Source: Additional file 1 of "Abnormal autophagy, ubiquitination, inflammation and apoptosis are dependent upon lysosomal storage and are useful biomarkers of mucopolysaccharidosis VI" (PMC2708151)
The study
The authors use skin fibroblasts from patients with mucopolysaccharidosis VI (MPS VI), a lysosomal storage disease caused by lack of the enzyme arylsulfatase B, fibroblasts from normal subjects, and a rat model, to ask how lysosomal storage relates to other cell pathways.

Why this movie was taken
It is the normal control for a live-cell test of lysosomal function; a companion movie films MPS VI cells. Normal human skin fibroblasts were kept without serum for 2 h, loaded for 1 h at 4°C with Alexa Fluor 488-labelled EGF (green) and LysoTracker Red (red, marks acidic compartments such as lysosomes), washed, and returned to medium with 10% serum. Yellow is overlap of green and red; grey is the transmitted-light (DIC) image. Single panel; fluorescence is a maximum projection of z-stacks about 10 µm thick, 63× objective. One frame every 15 min, 20 frames, about 4 h 45 min; clock at upper left. The bar in the frame is labelled 25 µm (the caption says 20 µm).

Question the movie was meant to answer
How do the EGF and LysoTracker signals in a normal fibroblast behave over time after loading, and where are they relative to each other?

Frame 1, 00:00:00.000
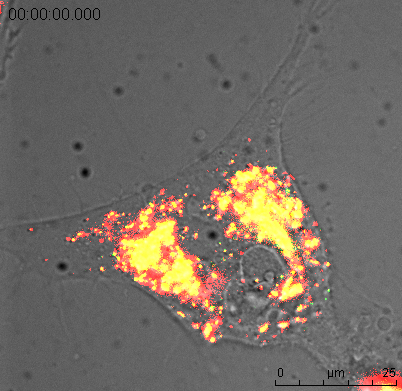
This is a normal skin fibroblast, a spread cell with long processes, whose endosomes and lysosomes take in and break down material. EGF binds its receptor at the surface. At 4°C bound EGF should largely stay there; on warming, receptor and ligand are normally internalised, sorted through early and multivesicular endosomes, and delivered to lysosomes, where acid hydrolases degrade them. LysoTracker accumulates in acidic compartments, including late endosomes as well as lysosomes. The experiment asks whether EGF reaches these compartments and how quickly its signal is then cleared, the baseline for judging MPS VI cells.

At clock zero the cell already holds a heavy load of both labels. EGF overlaps LysoTracker in two dense masses in the cell body, with smaller vesicles around them, while the processes are nearly empty. LysoTracker-only signal fringes the masses, and only a few EGF-only puncta lie apart from them. No continuous EGF outline marks the plasma membrane, so much of the EGF has probably been internalised already, perhaps during washing and warming before imaging. The overlap is only provisional evidence of delivery to lysosomes: the projection stacks vesicles from different depths, the signal looks saturated, and spectral bleed-through or autofluorescence could contribute. Degradation cannot be judged from one time point.

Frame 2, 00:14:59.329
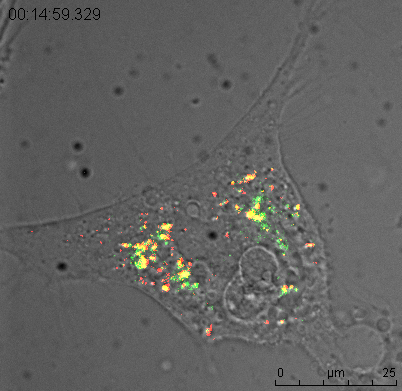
Both probes have fallen steeply within 15 minutes, while the fibroblast keeps its shape and processes. The two dense masses are now scattered vesicles at the same sites, so the labelled compartments have dimmed in place rather than dispersed. LysoTracker has dropped most, by about 90% of its labelled area against 83% for EGF, exposing EGF-only patches beside vesicles that still carry both. Some EGF therefore probably lies in weakly acidic endosomes, or in compartments that have lost the dye; the near-complete overlap at clock zero was probably exaggerated by saturation.

Lysosomal proteolysis could account for part of the EGF loss: in other primary human fibroblasts loaded with fluorescent EGF on ice, the signal peaked about 10 minutes after warming and then fell over the first hour (PMC9562898). Recycling can also remove ligand, and how long this cell was warm before clock zero is unknown. LysoTracker is not a hydrolase substrate: it is a reversible weak base that leaks out after washing, or when pH rises. Neighbouring cells at the field edges lost their signal too, so photobleaching or a focus or acquisition change may contribute. The drop alone does not measure degradation.

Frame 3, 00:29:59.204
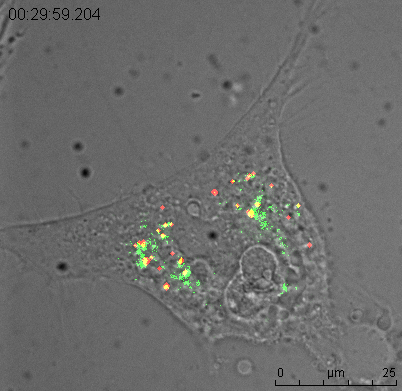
The fibroblast is losing LysoTracker faster than EGF, so the two signals separate without EGF visibly moving away. The small LysoTracker specks toward the left process and near the lower cell edge are gone, leaving a few compact vesicles, many still carrying EGF. EGF persists at its earlier sites in the cell body, somewhat patchier. Beside the large bilobed, rimmed body, a cluster that carried both probes now shows EGF alone. That favours dye loss from existing compartments over new EGF delivery to non-acidic ones, so EGF-only signal cannot be read as non-lysosomal.

The remaining LysoTracker vesicles may be the most acidic or largest, holding the weak base longest. Leakage or bleaching could explain the loss, as could a partial pH rise; the diamond-shaped spots suggest image filtering, which may also have erased dim vesicles. The modest EGF decline fits early degradation or recycling, but does not yet show lysosomal clearance.

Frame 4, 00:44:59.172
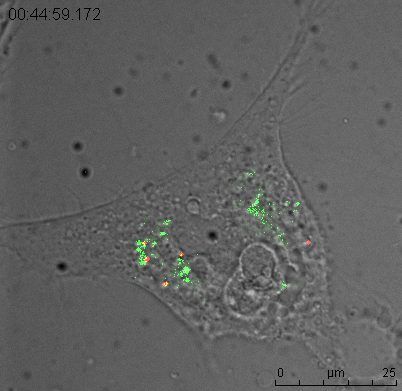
The fibroblast has lost nearly all its remaining LysoTracker signal while keeping much of its EGF. Only five LysoTracker spots remain of about twenty, four of them beside or overlapping EGF on the side toward the left process. The cluster above the bilobed body has lost LysoTracker completely, yet EGF still marks its position, so these are probably the same compartments without detectable dye. Size does not explain which spots lasted, as I suggested earlier: two of the largest have vanished while a small one near the right cell edge persists.

EGF has thinned unevenly, most clearly in that upper cluster, where the strongest double-labelled vesicle has become sparse EGF specks. Alexa 488 is largely insensitive to pH in this range, so acid quenching is an unlikely cause. Proteolysis with escape of labelled fragments, recycling, bleaching or focal drift could each contribute. The cell's stable outline argues against gross damage, but does not show whether its lysosomes remain acidic.

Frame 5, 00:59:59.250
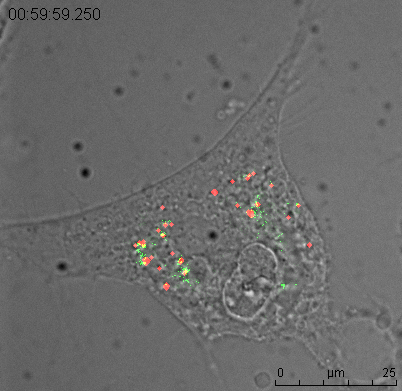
The fibroblast keeps losing EGF from its perinuclear endosomes and lysosomes: the brightly labelled area shrinks by about 40% in 15 minutes, to a similar extent in the upper and left clusters, while the small patch on the bilobed body's right flank holds. EGF does not brighten anywhere else, so ligand appears to be leaving these vesicles in place. Lysosomal degradation fits this timing, though recycling and Alexa bleaching remain possible. A focal change could add to the fall, since a round vesicle has vanished from the transmitted-light view and the bilobed body's rim looks different.

LysoTracker seems to return, from five spots to about 23, but this is not re-acidification. Every spot has exactly the shape and place it had at 30 minutes, although the cell has shifted by about 0.3 µm since then. Living vesicles would at least have moved with the cell, so the LysoTracker layer is probably the 30-minute image shown again. Its overlap with the present EGF therefore cannot be read as vesicles carrying both labels now.

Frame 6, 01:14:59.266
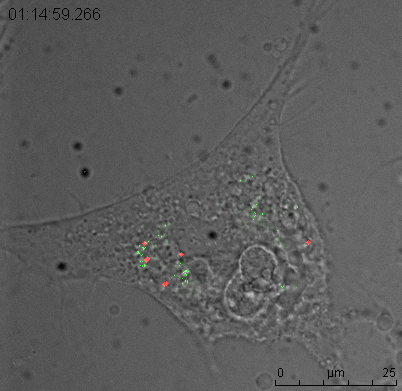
The fibroblast keeps losing EGF from the same perinuclear endosomes and lysosomes, with the brightly labelled area down by about 70% since 1 h. The upper cluster is reduced to a few bright specks over a dim haze, while the left clusters hold about 70% of the bright signal that remains. EGF does not gather anywhere new, so the vesicles seem to be emptying in place, as lysosomal proteolysis followed by escape of labelled fragments would predict. Recycling or secretion too dilute to see, and bleaching, could look the same. The round vesicle is back in the transmitted-light view, so focus has moved again; because EGF fell both as this vesicle was lost and as it returned, focus alone is an unlikely cause of the decline.

The five LysoTracker spots now shown are an exact repeat of the 45-minute set, just as those at 1 h repeated the 30-minute set. The layer is therefore alternating between two stored patterns and reports neither present acidity nor which EGF is in lysosomes.

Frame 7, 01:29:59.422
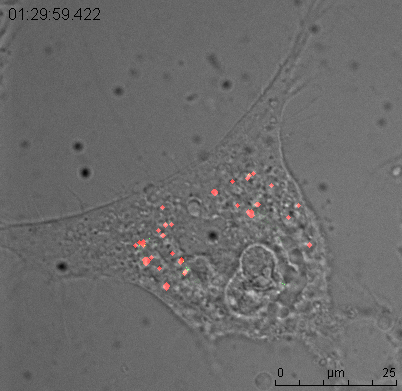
The fibroblast has now lost most of its detectable EGF: the brightly labelled area falls by more than 80% in 15 minutes and even the dim haze around it shrinks to about a quarter. EGF survives as a few specks, mainly in the left clusters and on the bilobed body's right flank, with a faint trace in the upper cluster. It does not reappear in the processes or at the cell edge. Lysosomal proteolysis fits this loss in place, with recycling and bleaching still possible. The granules and the bilobed body look much as they did at 1 h 15 min in transmitted light, so a large focal shift is unlikely to explain the drop, although a small one could exaggerate it.

The roughly 23 LysoTracker spots are again the 30-minute pattern, unchanged in every spot. That many lie where EGF was 15 minutes ago reflects where acidic vesicles were an hour earlier, so it neither shows that acidic compartments persist nor places the disappearing EGF inside them.

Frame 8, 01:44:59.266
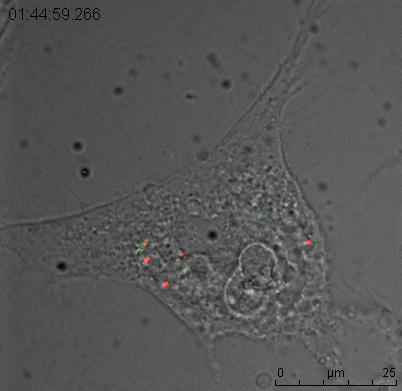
The fibroblast has little EGF left to clear, and the residue has stopped falling visibly. Sparse specks persist toward the left process, in the cluster to the left of the bilobed body and on that body's right flank, with a faint haze in the upper cluster. The bright specks cover about the same small area as 15 minutes ago and the haze slightly more, a difference small enough to come from focus or display. The loss since the first hour still stands and fits lysosomal proteolysis, with a slow tail of ligand not yet degraded or of retained labelled fragments; recycling and bleaching remain possible.

The five LysoTracker spots are the 45-minute pattern once more, unchanged, so they do not identify long-lived or especially acidic lysosomes. Where residual EGF touches them, the contact is between present EGF and an old LysoTracker image.

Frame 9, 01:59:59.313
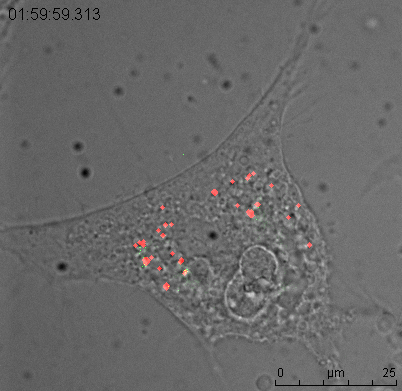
The fibroblast keeps a small residue of EGF at its old perinuclear sites. Specks remain in the left clusters and two faint ones in the upper cluster, while the speck on the bilobed body's right flank has dimmed to haze. The haze as a whole covers somewhat more area than 15 minutes ago rather than less. This is probably a focal or display change and not new uptake, since it rises only where EGF already was. The residue may be undigested ligand or labelled fragments retained in lysosomes, but a signal that rises this way cannot be used to time the end of clearance. A single EGF-channel speck lies outside the cell, so isolated specks are near the noise level.

LysoTracker again shows the 30-minute pattern in every detail. The apparent contrast between many acidic vesicles and few EGF specks therefore compares two different times, and does not show that cargo has been cleared from vesicles that persist.

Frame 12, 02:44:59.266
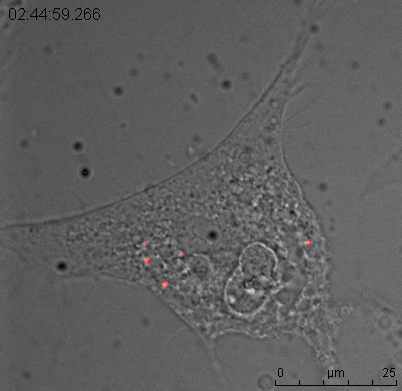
The fibroblast has now lost virtually all detectable EGF. The last specks in the left and upper clusters disappeared between 2 h and 2 h 15 min, and through 2 h 45 min only scattered dim traces come and go at the old sites, the clearest beside the small round body near the left clusters. No label collects elsewhere in the cell. This course fits lysosomal proteolysis: in other human fibroblasts, fluorescent EGF loaded on ice is already falling 20 to 30 minutes after warming (PMC9562898). The abrupt finish probably reflects weak signal crossing the detection limit, and recycling or bleaching could still contribute.

The LysoTracker layer passed from five spots to about 23 and back to five, each set an exact repeat of the 45- and 30-minute patterns. Meanwhile the granules in transmitted light kept rearranging. Acidic vesicles in such a cytoplasm would not hold exactly the same places, so the layer is replayed and says nothing about present acidity or lysosome movement.

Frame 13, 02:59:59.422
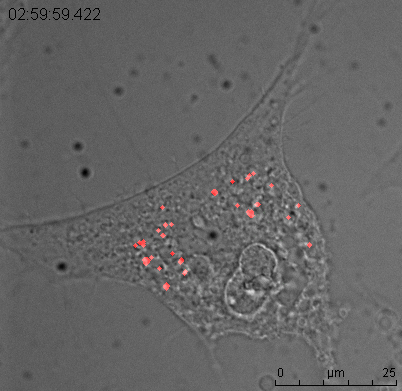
The fibroblast's interior changes while its EGF stays at the detection limit. A bright, elongated vesicle, about 2.2 by 1.5 µm, has come into view over the smoother central area, probably the nucleus, where none was seen through 2 h 45 min. The surrounding granules and the bilobed body look almost unchanged, so the vesicle probably moved or swelled into the plane rather than being revealed by a large focal shift. It carries neither label and its identity is unknown.

EGF has not visibly re-accumulated; only dim traces persist, the clearest beside the small round body. At clock zero these same perinuclear regions were packed with both labels, so the cell's endosomes and lysosomes appear to have lost their ligand without moving it anywhere else detectable. This remains consistent with lysosomal proteolysis, though recycling and bleaching are still not excluded.

The roughly 23 LysoTracker spots are the replayed 30-minute pattern, so they show neither new lysosomes nor renewed acidification. Their offset of about half a micrometre from the five-spot set matches the shift of the whole cell between 30 and 45 minutes, and is not vesicle movement.

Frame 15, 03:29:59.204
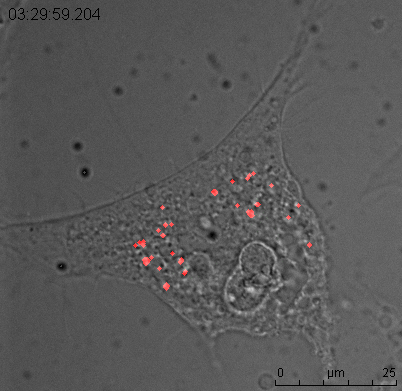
The fibroblast shows no sign of regaining EGF. Ligand stays at the detection limit at 3 h 15 min and now, apart from faint traces beside the small round body and in the upper cluster. This supports lasting net loss rather than a brief dip. Lysosomal proteolysis remains the likeliest cause, with recycling and bleaching still possible.

The cell keeps its processes and adhesion while its interior keeps moving. The bright vesicle over the probable nucleus has shifted about 1.7 µm relative to the bilobed body since 3 h, most of it by 3 h 15 min. The rest of the cell holds together in the same period, so this is movement of the vesicle itself and not of the cell or the stage. Motor-driven transport or slow drift in the cytoplasm could produce it; frames 15 minutes apart cannot distinguish them.

LysoTracker is again the unchanged 30-minute pattern after the unchanged 45-minute one, which a moving cytoplasm could not produce, so it gives no reading of present acidity.

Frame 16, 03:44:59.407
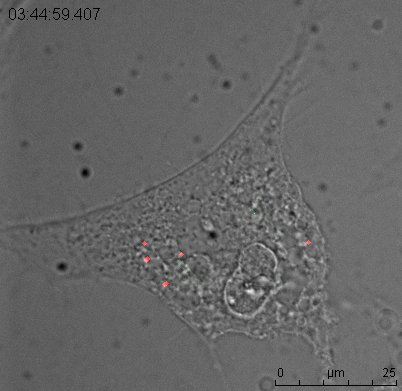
The fibroblast still holds a trace of EGF-channel signal in its old perinuclear clusters. A dim haze has returned over about half the area it covered at 2 h and in nearly the same pattern: beside the small round body, in the upper cluster, with one tiny point there, and weakly toward the left process. The cell has probably not taken up or moved EGF to make it, because it lies where EGF was before. A focal change is the likely reason for its return, since the bilobed body, the granules and the vesicle over the probable nucleus all look different in transmitted light. The haze could be undegraded ligand, retained labelled fragments or weak autofluorescence of lysosomes. It also means that some of the earlier disappearance reflected detection as well as clearance, although the large loss of bright EGF in the first two hours stands.

LysoTracker's five spots are the replayed 45-minute pattern and do not indicate lost acidity.

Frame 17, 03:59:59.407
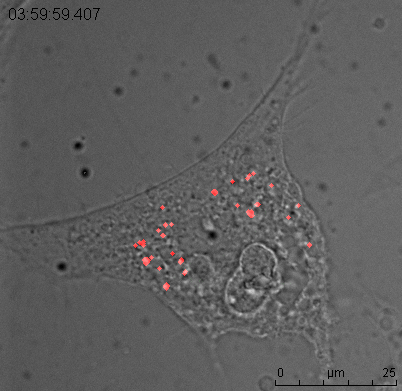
The fibroblast shows no clear new step in ligand handling: the EGF-channel haze seen 15 minutes ago has gone again, back to the level of 3 h 30 min, in the upper and left clusters together. A true burst of uptake followed by complete degradation would be unlikely within half an hour and without any signal elsewhere. The transmitted-light view has also moved back toward its appearance at 3 h 30 min, so the haze probably came and went with focus. It is therefore neither evidence of re-accumulation nor, in its loss, of further degradation. The large net loss of bright EGF over the first two hours is unaffected and still fits lysosomal proteolysis, with recycling and bleaching open.

The roughly 23 LysoTracker spots are the 30-minute pattern replayed and do not show renewed acidification. The cell keeps its spread shape and processes, so it is probably still healthy, although shape alone cannot report lysosomal function.

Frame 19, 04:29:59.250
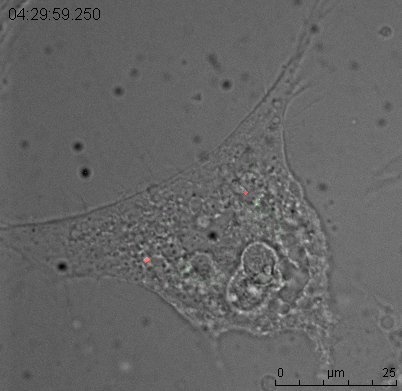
The fibroblast's EGF-channel haze is rising again at the old perinuclear sites. From almost nothing at 4 h it increases slightly by 4 h 15 min and about fourfold more by now, covering nearly the area seen at 2 h, mostly in the upper cluster, where there are two tiny points, and beside the small round body. The cell was not given new labelled EGF, so this is unlikely to be uptake. Most granules and the bilobed body look similar to 15 minutes ago, so a large focal shift is not an obvious cause, although the vesicle over the probable nucleus has become paler and rounder and moved by more than a micrometre. Residual ligand or labelled fragments seen with a changed display or detection, or autofluorescence building up in lysosomes, are all possible.

LysoTracker has broken its alternation: after the repeated five-spot pattern at 4 h 15 min, two spots appear in an arrangement not shown before. One sits near a familiar site toward the left process; the other, near the upper cluster, matches no earlier recurrent spot. This is probably the first fresh LysoTracker image since 45 minutes. Little dye is now detectable, probably through leakage or bleaching, but lost acidity cannot be excluded. The cell keeps its spread shape and processes.

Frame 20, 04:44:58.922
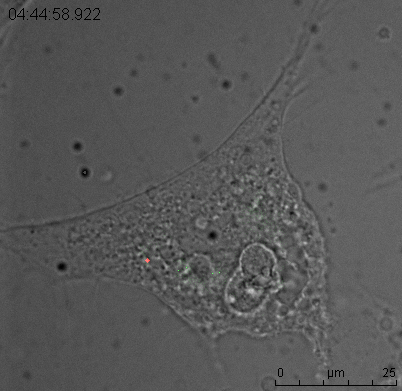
The fibroblast ends the movie with its EGF-channel haze still rising, by more than half in area since 4 h 30 min, and now wider than at 2 h though almost all at the faintest level. It lies in the upper cluster, beside the small round body and in the left clusters, the perinuclear regions that were packed with ligand at the start. Four single points flank the small round body, but isolated points are no larger than noise. Without new labelled EGF the rise is unlikely to be uptake; residual ligand or fragments under changed detection, or lysosomal autofluorescence, fit better. The haze therefore weakens any claim that the label was cleared completely.

LysoTracker is down from two spots to one, near the familiar site toward the left process, so overlap can no longer show whether the residue is lysosomal.

Overall, EGF began largely overlapping acidic compartments, and its bright signal disappeared within about two hours without gathering elsewhere. That fits lysosomal degradation, but bleaching and recycling were not excluded. Because the LysoTracker layer repeated two early patterns from 1 h to 4 h 15 min, it cannot establish lasting acidity, even though the cell stayed spread and intact.

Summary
A fibroblast normally internalises EGF bound to its receptor, sorts it through endosomes and degrades it in acidic lysosomes; LysoTracker marks acidic late endosomes and lysosomes. At clock zero this cell already held both labels in two dense, largely overlapping perinuclear masses, with almost none in its processes, so uptake probably preceded imaging. Both signals fell steeply by 15 min. Bright EGF then shrank at the same sites and was sparse by 1 h 30 min; its last distinct specks faded between 2 h and 2 h 15 min, without accumulating elsewhere. This course fits lysosomal proteolysis. A dim EGF-channel haze flickered back at 3 h 45 min, probably with focus, and rose from 4 h 15 min to the end at the old sites, for reasons the movie does not show.

LysoTracker dropped to about 23 spots by 30 min and five by 45 min. From 1 h to 4 h 15 min the layer only alternated exact copies of these two patterns while the cell shifted and its granules rearranged, so this stretch carries no new information on acidic compartments. Two spots remained at 4 h 30 min and one at the end. The cell stayed spread and intact.

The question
The movie answers this partly. EGF begins almost wholly overlapping LysoTracker around the nucleus (98% of its bright area at clock zero), then both double-labelled and EGF-only sites appear: overlap is 58% at 15 min, 27% at 30 min and 6% at 45 min, mainly because LysoTracker disappears faster. After 45 min colocalisation cannot be judged, because the LysoTracker layer is replayed until 4 h 15 min. Bright EGF is nearly all lost by about 2 h 15 min. The initial overlap may be inflated by saturation and projection, and bleaching or recycling could contribute to EGF loss. In the companion MPS VI cell, bright EGF was still extensive at 3 h, so the normal cell lost it sooner; if both were imaged alike, bleaching alone is a less likely cause, but this is one cell of each and settings may differ. Late EGF-channel signal needs caution: between 4 h 30 min and 4 h 45 min the MPS VI cell brightens throughout, including its nucleus, which points to autofluorescence or a detection change more than to ligand. The movie supports efficient loss of EGF but does not prove lysosomal degradation or sustained acidity.

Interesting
1. The cell contains a rimmed, bilobed body, about 12 by 15 µm, that persists throughout. EGF and LysoTracker flank it at clock zero but do not fill it. It could be a large vacuole, engulfed material or a lobed nucleus; I am unsure. DNA, LAMP1 and membrane stains with z-sections would distinguish these.

2. The left perinuclear clusters kept bright EGF longer than the upper cluster: about 10% of the 30-minute area remained at 1 h 15 min, against 4%. Endolysosomes may differ in maturity or protease activity, but unequal loading or focus could look the same, and the late haze was stronger in the upper cluster. My confidence is low. DQ-BSA or a cathepsin probe, with each vesicle tracked in 3D, would test it.

3. Both labels started tightly perinuclear, with the processes nearly empty. In other cells, lack of amino acids confines lysosomes near the nucleus through Rap1, which serum withdrawal did not activate (PMC7078236), so whether the serum-free period contributed here is a guess; EGF-laden endosomes also normally gather near the nucleus within about an hour (PMC5546484, HeLa cells). LAMP1 imaging with and without starvation, and with dynein inhibited, would test it without depending on acidity.

